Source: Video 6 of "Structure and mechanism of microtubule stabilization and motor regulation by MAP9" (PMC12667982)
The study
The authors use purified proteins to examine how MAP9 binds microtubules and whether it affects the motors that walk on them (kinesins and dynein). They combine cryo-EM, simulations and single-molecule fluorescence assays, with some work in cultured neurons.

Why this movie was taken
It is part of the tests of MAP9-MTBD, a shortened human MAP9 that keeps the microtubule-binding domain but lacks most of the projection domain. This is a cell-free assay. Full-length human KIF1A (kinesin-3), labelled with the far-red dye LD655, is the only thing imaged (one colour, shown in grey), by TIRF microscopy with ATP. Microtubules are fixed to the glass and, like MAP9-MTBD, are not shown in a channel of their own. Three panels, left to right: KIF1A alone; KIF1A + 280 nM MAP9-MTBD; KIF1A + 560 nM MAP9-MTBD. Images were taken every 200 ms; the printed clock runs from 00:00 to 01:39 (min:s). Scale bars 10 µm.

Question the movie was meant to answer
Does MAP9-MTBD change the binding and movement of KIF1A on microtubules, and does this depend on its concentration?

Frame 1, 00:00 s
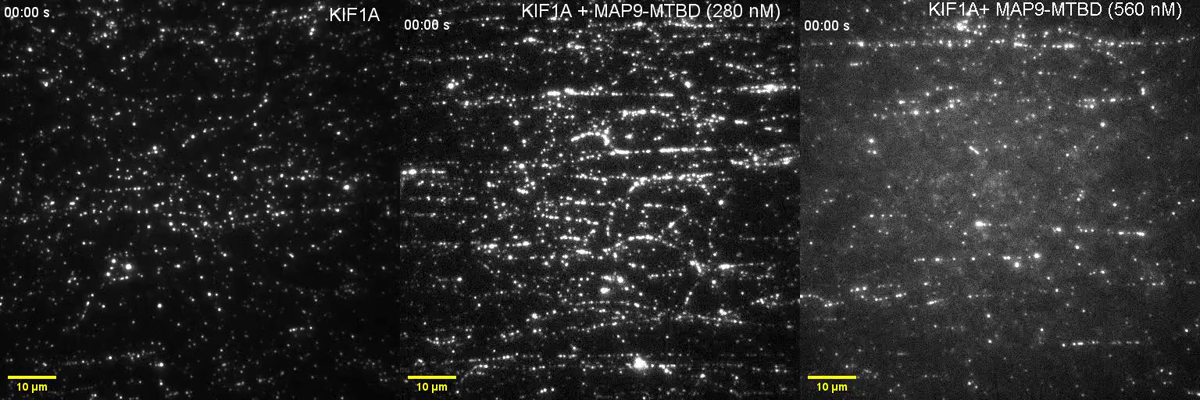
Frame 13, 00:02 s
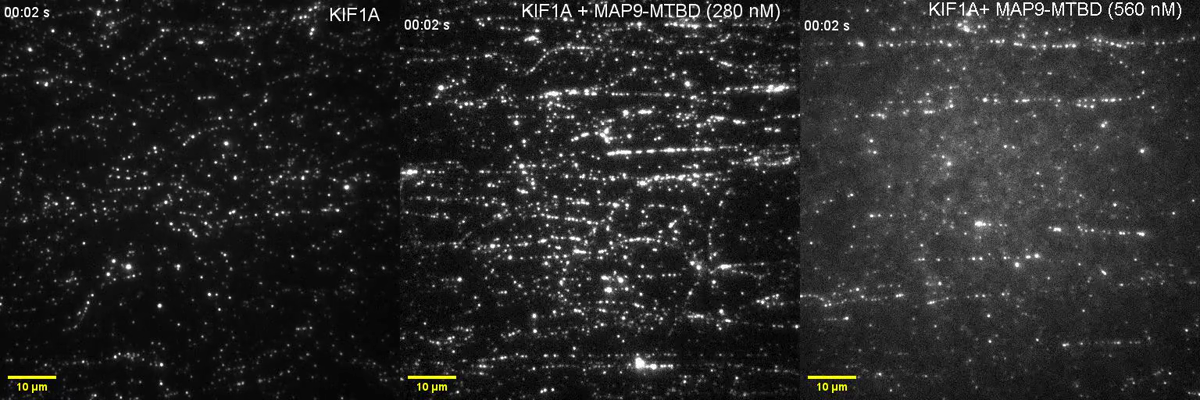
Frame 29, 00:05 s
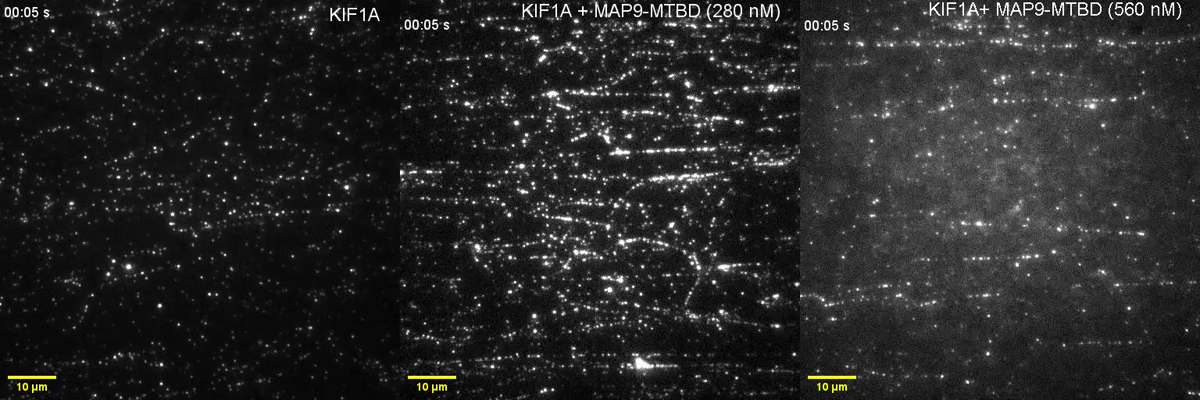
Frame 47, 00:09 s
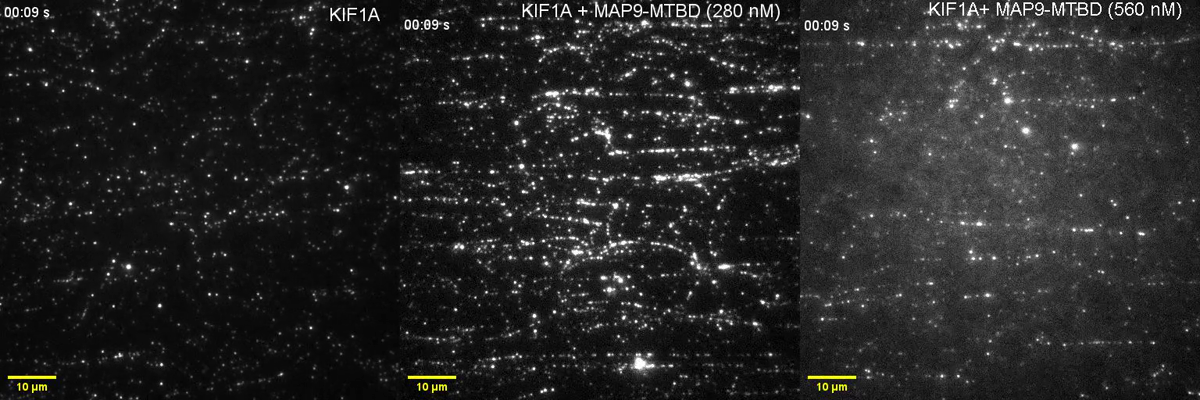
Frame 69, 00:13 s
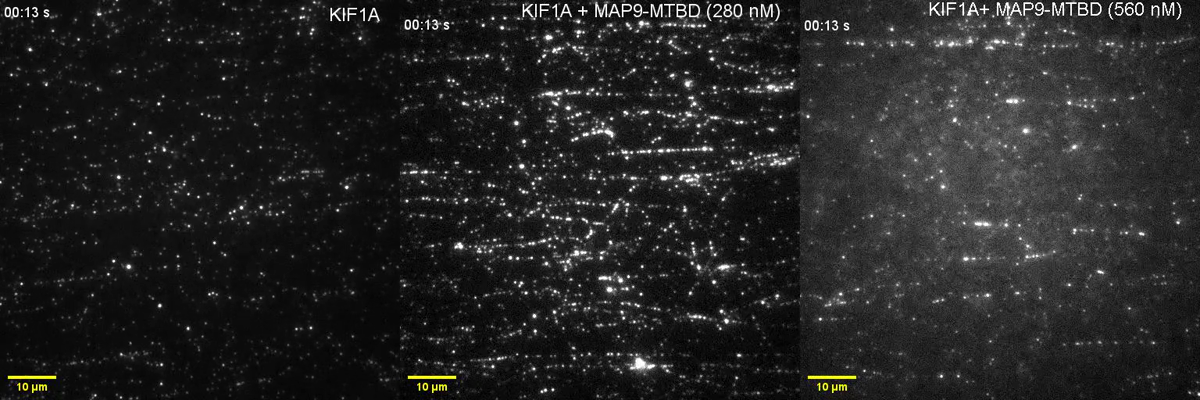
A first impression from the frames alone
At the higher MAP9-MTBD dose fewer bound KIF1A motors walk, but walkers keep normal speed. The notes' tracking gives walking shares of about 30%, 33% and 16% at 0, 280 and 560 nM, while median speeds of runs over 3 µm stay at 0.73, 0.80 and 0.77 µm/s. An on/off change (bound but not stepping) without slowing differs from simple drag or complete blocking. Inference: dense MTBD could leave motors tethered, perhaps through the K-loop, without productive stepping, or this sample could hold more autoinhibited or clustered motor. Selecting runs over 3 µm could hide slow walkers, haze hinders tracking, and there is only one field per dose.

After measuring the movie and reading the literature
Fewer motors walk at high dose, but faster
In the one field filmed at the higher dose of the microtubule-binding fragment, 198 of 1669 tracked motor spots made directed runs (12%, against 18% at the lower dose and 16% without it), and those runs were faster and briefer rather than unchanged in speed; one field per dose cannot show that the fragment is the cause.

KIF1A spots land on microtubules and walk, sit still, or leave within seconds. The first reader said that at 560 nM MAP9-MTBD fewer bound motors walk while walkers keep their speed. First, the limits: there is one field per dose, no second KIF1A + MTBD movie, and motor concentration per panel is not given. A dose effect therefore cannot be tested.

I traced microtubules, tracked spots and kept those on the traces. Speed is not constant. Median directed-run speed is 0.67, 0.86 and 1.16 um/s at 0, 280 and 560 nM; 2 of 17, 13 of 38 and 18 of 23 microtubules have a median of at least 1 um/s, and this holds at a stricter detection threshold. Synthetic movers are read back at their true speed, and fast ones are found less often than slow ones at 560 nM, so tracking does not create the rise. Walker tracks shorten from 4.4 to 2.2 s.

The share is less secure. Strict walkers are 121 of 761, 287 of 1621 and 198 of 1669. The fall from 280 to 560 nM is resolved (0.021 to 0.092), the fall from 0 nM is not (-0.008 to 0.085), and neither is resolved at the stricter threshold. On the other side, recall of movers is equal or higher at 560 nM, so the true gap could be larger. Glass-bound spots explain little.

The cause is open. In Video 3, a similarly hazy panel with only 15 nM full-length MAP9 gives 234 walkers of 2265 at 1.08 um/s, with similar recall, although the paper places that dose in its stimulating range. Low share with fast runs is thus not specific to dense MTBD, though another protein is an imperfect comparator. Dynein with 320 nM MTBD shows no clear drop. Static tracks are not longer (2.4, 2.2, 2.0 s), which gives tethering no support; breakage limits that test. The K-loop idea is untested.

The paper plots most of this: run frequency lower at 560 than 280 nM, and faster, shorter runs. It counts processive motors only and gives no walking share. My 0 to 280 nM speed rise is opposite to its plotted fall, and the movie's 0 nM speed is far below its value; I cannot explain that. The nearest paper I opened shows KIF1A binding without walking, and faster but shorter runs, on septin-coated microtubules. What is left as new is one share from one field.

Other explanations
1. Real MTBD effect: landings convert less often to runs on a crowded lattice (about 25%). For: 280-560 share gap at the main threshold; recall bias would enlarge it; the paper's run frequency also falls 280 to 560 nM and its mean speed rises. Against: gap not resolved at the stricter threshold; the paper's frequency partly recovers at 1120 nM; the reported KD of 43 nM predicts about 87% vs 93% occupancy by simple binding; no clear DDR change.
2. More monomeric or autoinhibited motor on the tracks (about 10%). For: walkers locally brighter than static spots, 1.13x, 1.23x, 1.29x; FL KIF1A is used at high concentration to dimerise. Against: ratios overlap widely and bright spots track more easily.
3. Detection or tracking artefact in the share (about 10%). For: strict recall is low and uneven, and the gap weakens at a higher threshold. Against: recall is equal or better at 560, which would shrink rather than create a drop.
4. Glass-bound spots: rejected as the main cause, 0.14-0.26 of 1.6-2.1 non-walkers per um per min.
5. K-loop tethering: no test possible here; the static tracks give no support.

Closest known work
Nearest opened: PMC10463263 (septins): KIF1A(1-393) binds without processive motion on SEPT5/7/11-coated MTs; SEPT2/6/7 gives six-fold more pausing and about 70% shorter runs; 10 nM SEPT2/6/7/9 gives faster, shorter runs and fewer landings. Differs: septins, truncated dimer. Left as new: only the walking share of full-length KIF1A with MAP9-MTBD, in one field.
Source PMC12667982 (opened): same assay; frequency, speed and run length by dose, no walking share.
PMC5902456 (MAP7/tau competition; abstract only): other MAPs.
PMC2661964 (abstract only): autoinhibited kinesin-3 becomes processive on release.
PMC7181406 (tried as the earlier MAP9/kinesin-3 paper, from memory): not in the open collection, so unread.

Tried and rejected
Unmasked tracking, which mixes in glass spots (0.165, 0.278, 0.122). Net displacement as the sole walking test: static spots falsely pass 14-21%; the strict test cuts this to 4-7% but recovers only a third to two thirds of movers. Kymograph autocorrelation at 1 s: no separate moving peak. Haze hiding walkers: rejected by injection. Time trend: strict share by thirds 0.140, 0.166, 0.188 (0 nM); 0.212, 0.147, 0.148 (280); 0.128, 0.115, 0.111 (560), so the 280-560 gap is largest in the first third. The 500 nM full-length panel: 8 MTs and 5 strict walkers, too few. A check was a failed script.

